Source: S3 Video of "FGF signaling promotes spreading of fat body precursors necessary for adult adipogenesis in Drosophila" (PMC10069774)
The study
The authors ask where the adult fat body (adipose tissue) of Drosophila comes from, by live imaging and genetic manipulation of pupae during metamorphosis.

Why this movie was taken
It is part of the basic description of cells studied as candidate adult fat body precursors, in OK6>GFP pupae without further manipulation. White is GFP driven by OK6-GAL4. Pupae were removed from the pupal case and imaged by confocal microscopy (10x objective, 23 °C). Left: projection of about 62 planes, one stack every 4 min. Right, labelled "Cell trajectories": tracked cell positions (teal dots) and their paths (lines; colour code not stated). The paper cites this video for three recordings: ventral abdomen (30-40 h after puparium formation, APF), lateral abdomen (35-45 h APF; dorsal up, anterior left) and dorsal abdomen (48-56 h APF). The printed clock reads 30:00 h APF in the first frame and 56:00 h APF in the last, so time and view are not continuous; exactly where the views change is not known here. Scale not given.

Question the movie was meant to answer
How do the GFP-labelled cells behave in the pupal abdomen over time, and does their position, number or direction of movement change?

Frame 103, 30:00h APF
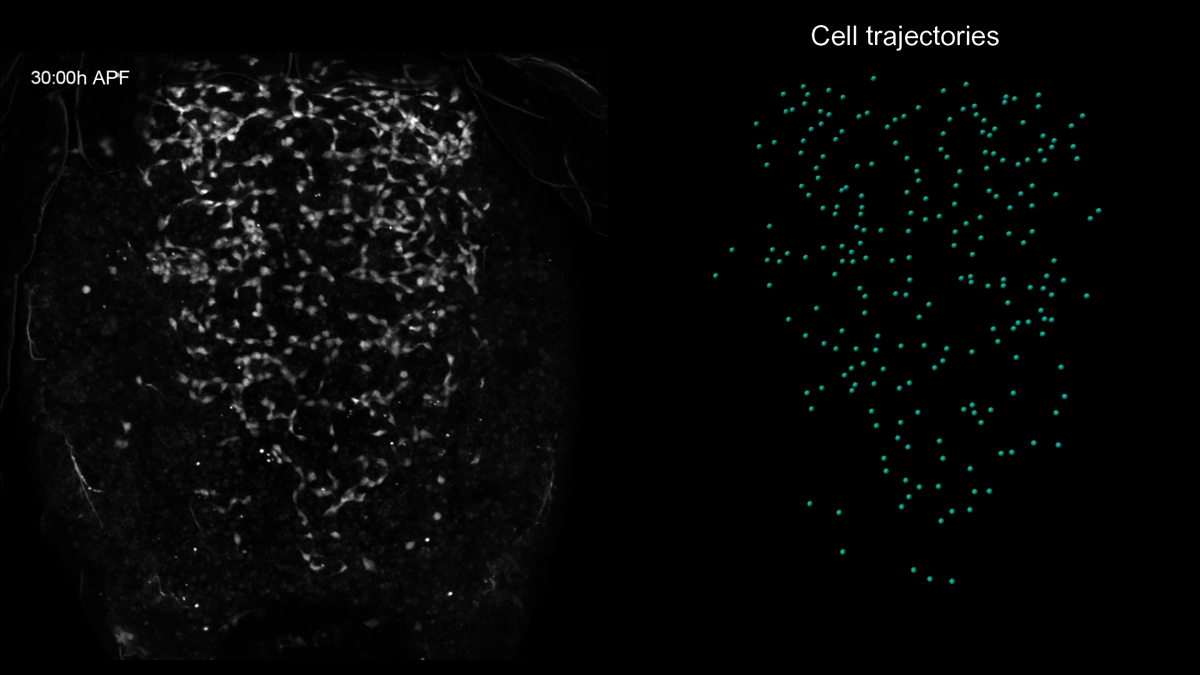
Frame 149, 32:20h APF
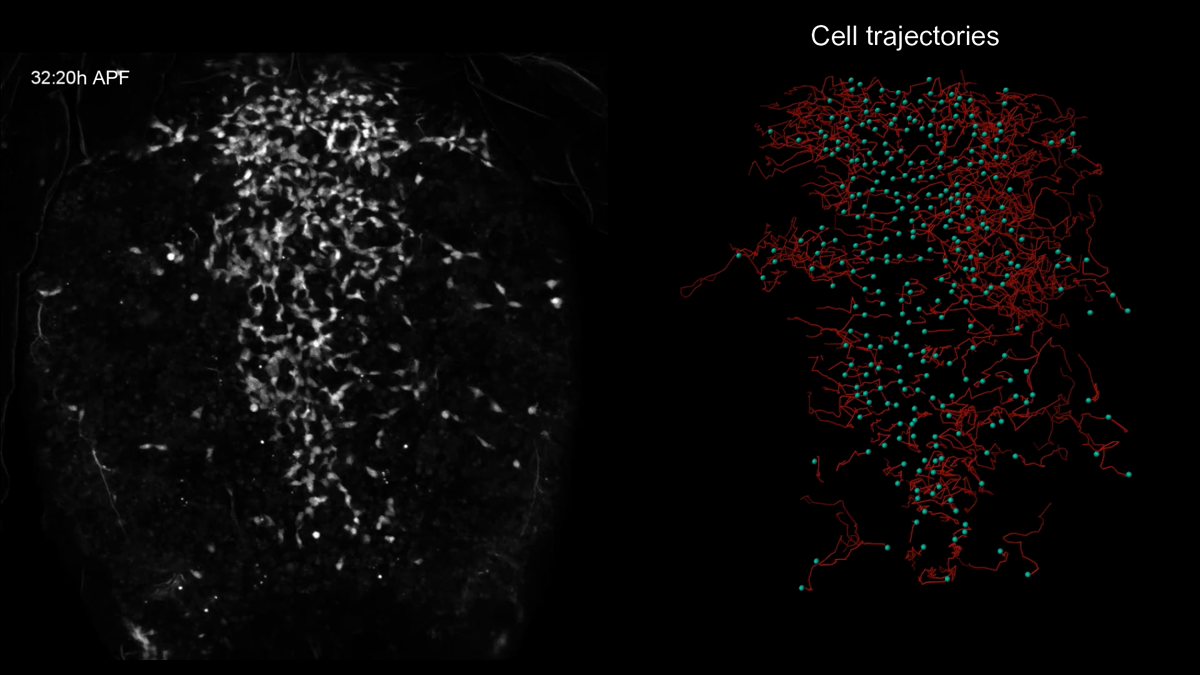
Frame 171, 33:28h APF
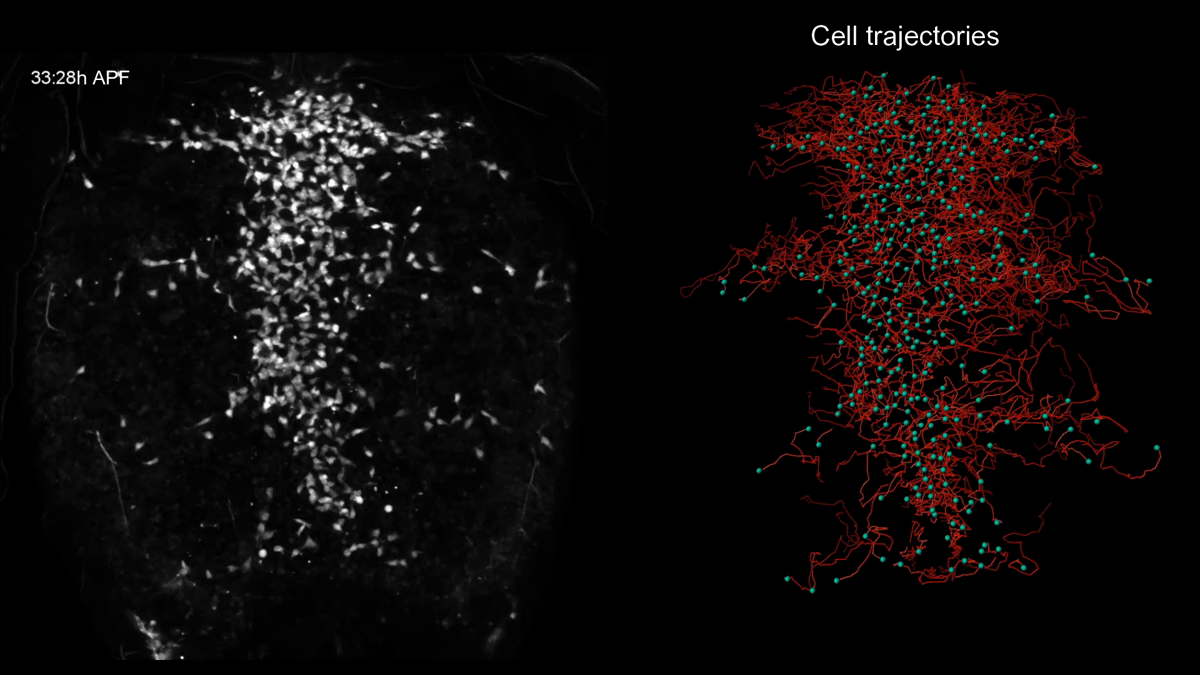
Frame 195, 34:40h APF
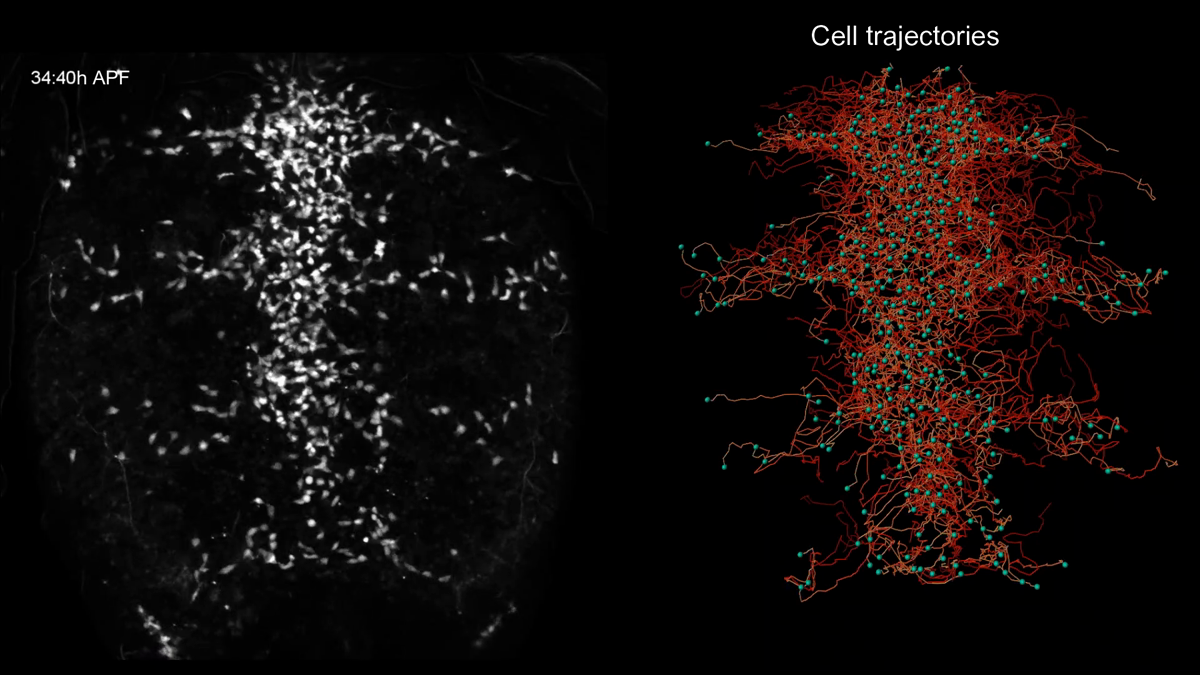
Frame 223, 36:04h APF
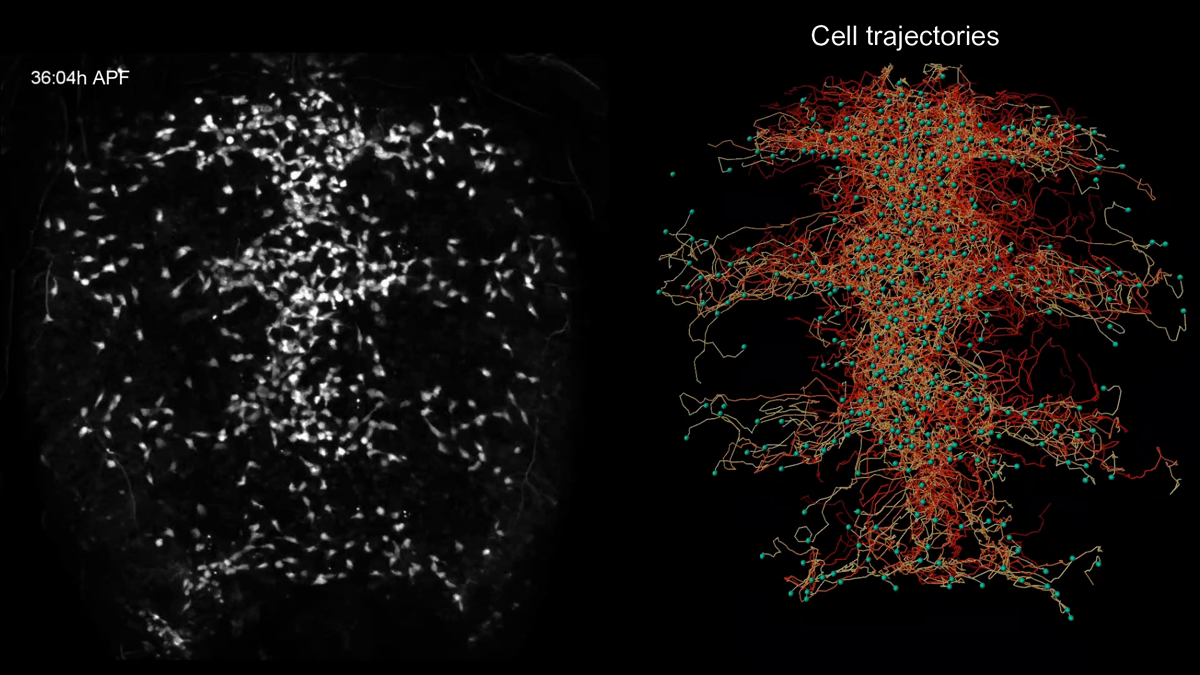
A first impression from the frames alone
Precursors converge and pack at the ventral midline, then the same population reverses and disperses. Seen: the broad branched meshwork at 30:00 condenses into a narrow band by 32:20-33:28. From about 34:40-36:04 net movement reverses, and by 37:28 the cells form segmental rows and flank columns. Simple outward spread would not need an inward phase first. Cells round up and lose links while packed, then look elongated again from about 35:20, so shape and direction change together. Inference: a timed switch in cue or responsiveness (for example hormonal), or a density threshold at which contact repulsion overcomes attraction. Early tracks cross the areas beside the midline that later stay nearly empty, so a permanent barrier is unlikely.

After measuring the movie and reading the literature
Fat precursors gather at midline, then spread
In the fly pupa, future fat cells move toward the belly midline at about 31-33 h and then spread outward, a sequence the source paper already reports and links to contraction of the larval skin; in this one recording a few edge cells already move outward while most are still moving in.

Limits first. No epidermal marker exists here, the background test failed to reproduce in the knockdown pupa, no strict track follows a cell through the turn, and there is only one wild-type recording.

Within those limits, the in-then-out movement of the population is real. The median distance of precursors from the ventral midline falls from 86 to about 46 px by 33 h APF and grows to about 151 px by 40 h. Mean velocity is most inward at 31.5 h, near zero at 33-34.5 h and outward from 35 h. In strict tracks, 46 of 133 cells starting within 15-140 px moved inward at 31-32.5 h and 2 outward; at 35-37 h, 38 of 92 beyond 60 px moved outward and 8 inward. The pattern is mirror symmetric, so drift is not the cause. Rounding and re-elongation were not confirmed.

The first reader's explanation, a switch in the cells or a density threshold, is not supported. Background texture beside the band, cells masked, moves inward in 43 of 52 left and 19 of 24 right windows at 31.5-32.5 h, but in only 15 of 54 windows farther out. Early neighbours move together (alignment 0.32-0.47 at 30-31.5 h), and from 32.5 to 37.6 h hardly at all (at most 0.11). This suits cells carried by a sheet and later crawling individually. It is not clean: inward windows persist on the left at 36 h (6 of 9; right 0 of 8), the texture's tissue is unknown, and windows overlap. Carriage remains an inference, about 75% likely.

In one srp-knockdown pupa with 172 rather than 385 starting cells, the course is similar, which argues against overall number as the trigger; local density is untested. The S2 control appears to be the S3 recording.

Nor is the turn synchronous. At 31.5-33 h, 6 of 11 tracks starting beyond 140 px moved outward and 1 inward, while nearer in, at 60-140 px, 18 of 53 moved inward and 3 outward. This is a small count, and two populations cannot be excluded.

The source paper already reports the main event: convergence at about 32 h, coincident with contraction and replacement of the larval ventral epidermis, then lateral and dorsal spreading, labelled in Fig 4A. Coherent movement of larval epidermis to the dorsal midline is known (PMC3314956). What remains new is a minor refinement: outward-moving edge cells during contraction, in one pupa.

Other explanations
1) Trigger by overall precursor number or density. For: spreading follows packing. Against: 1 of 1 srp-knockdown pupa (172 initial cells vs 385 in control) has a similar course, median distance about 85 -> 40 -> 59 px vs 84 -> 45 -> 72 px. Limits: one animal, srp loss alters cells, local clusters dense; its contraction starts earlier and it ends less spread. Local density not tested. Likelihood 7%.
2) Cell-intrinsic timed switch, e.g. hormonal. For: stereotyped timing; FGF later affects direction (Fig 6). Against: 6 of 11 edge cells moved out at 31.5-33 h while 18 of 53 nearer cells moved in (3 out). Cannot be run: receptor block or ecdysone manipulation at 28-35 h. Likelihood 10%.
3) Separate inward and outward populations. For: edge outward movers; 0 strict tracks span the turn. Against: the central band supplies the later spread at population level. Cannot be excluded; likelihood 8%.
4) Drift, focus or splice: excluded for the main effect, which is mirror symmetric with the midline estimate within 303-313 px during contraction.

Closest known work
PMC10069774 (source, opened): same recording, event, timing and explanation. Left as new: only the overlap, 6 of 11 edge tracks outward during convergence, and the similar timing in one srp-knockdown pupa. PMC3314956 (passages opened): larval epidermal cells move as a coherent sheet to the DORSAL midline from about 28 h APF; supports the tissue motion in kind, but dorsal and without fat precursors. PMC4538364 and PMC2672598 (passages opened): histoblast nests, including ventral pairs; no precursor movement. PMC7132776 and PMC8967408 (abstracts only). Six searches found no other paper on this convergence.

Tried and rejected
Same-cell reversal: loose linking 6 of 23, strict linking 0 spanning tracks; not claimed. Cell rounding: no trend. Background motion in srp knockdown: did not support. S2 control as replicate: apparently the same recording. First background pass gave up to 45 px/h and may include cell edges; strict masking gave 15-25 px/h medians. A clean stop of background motion by 34-36 h: not borne out on the left side.

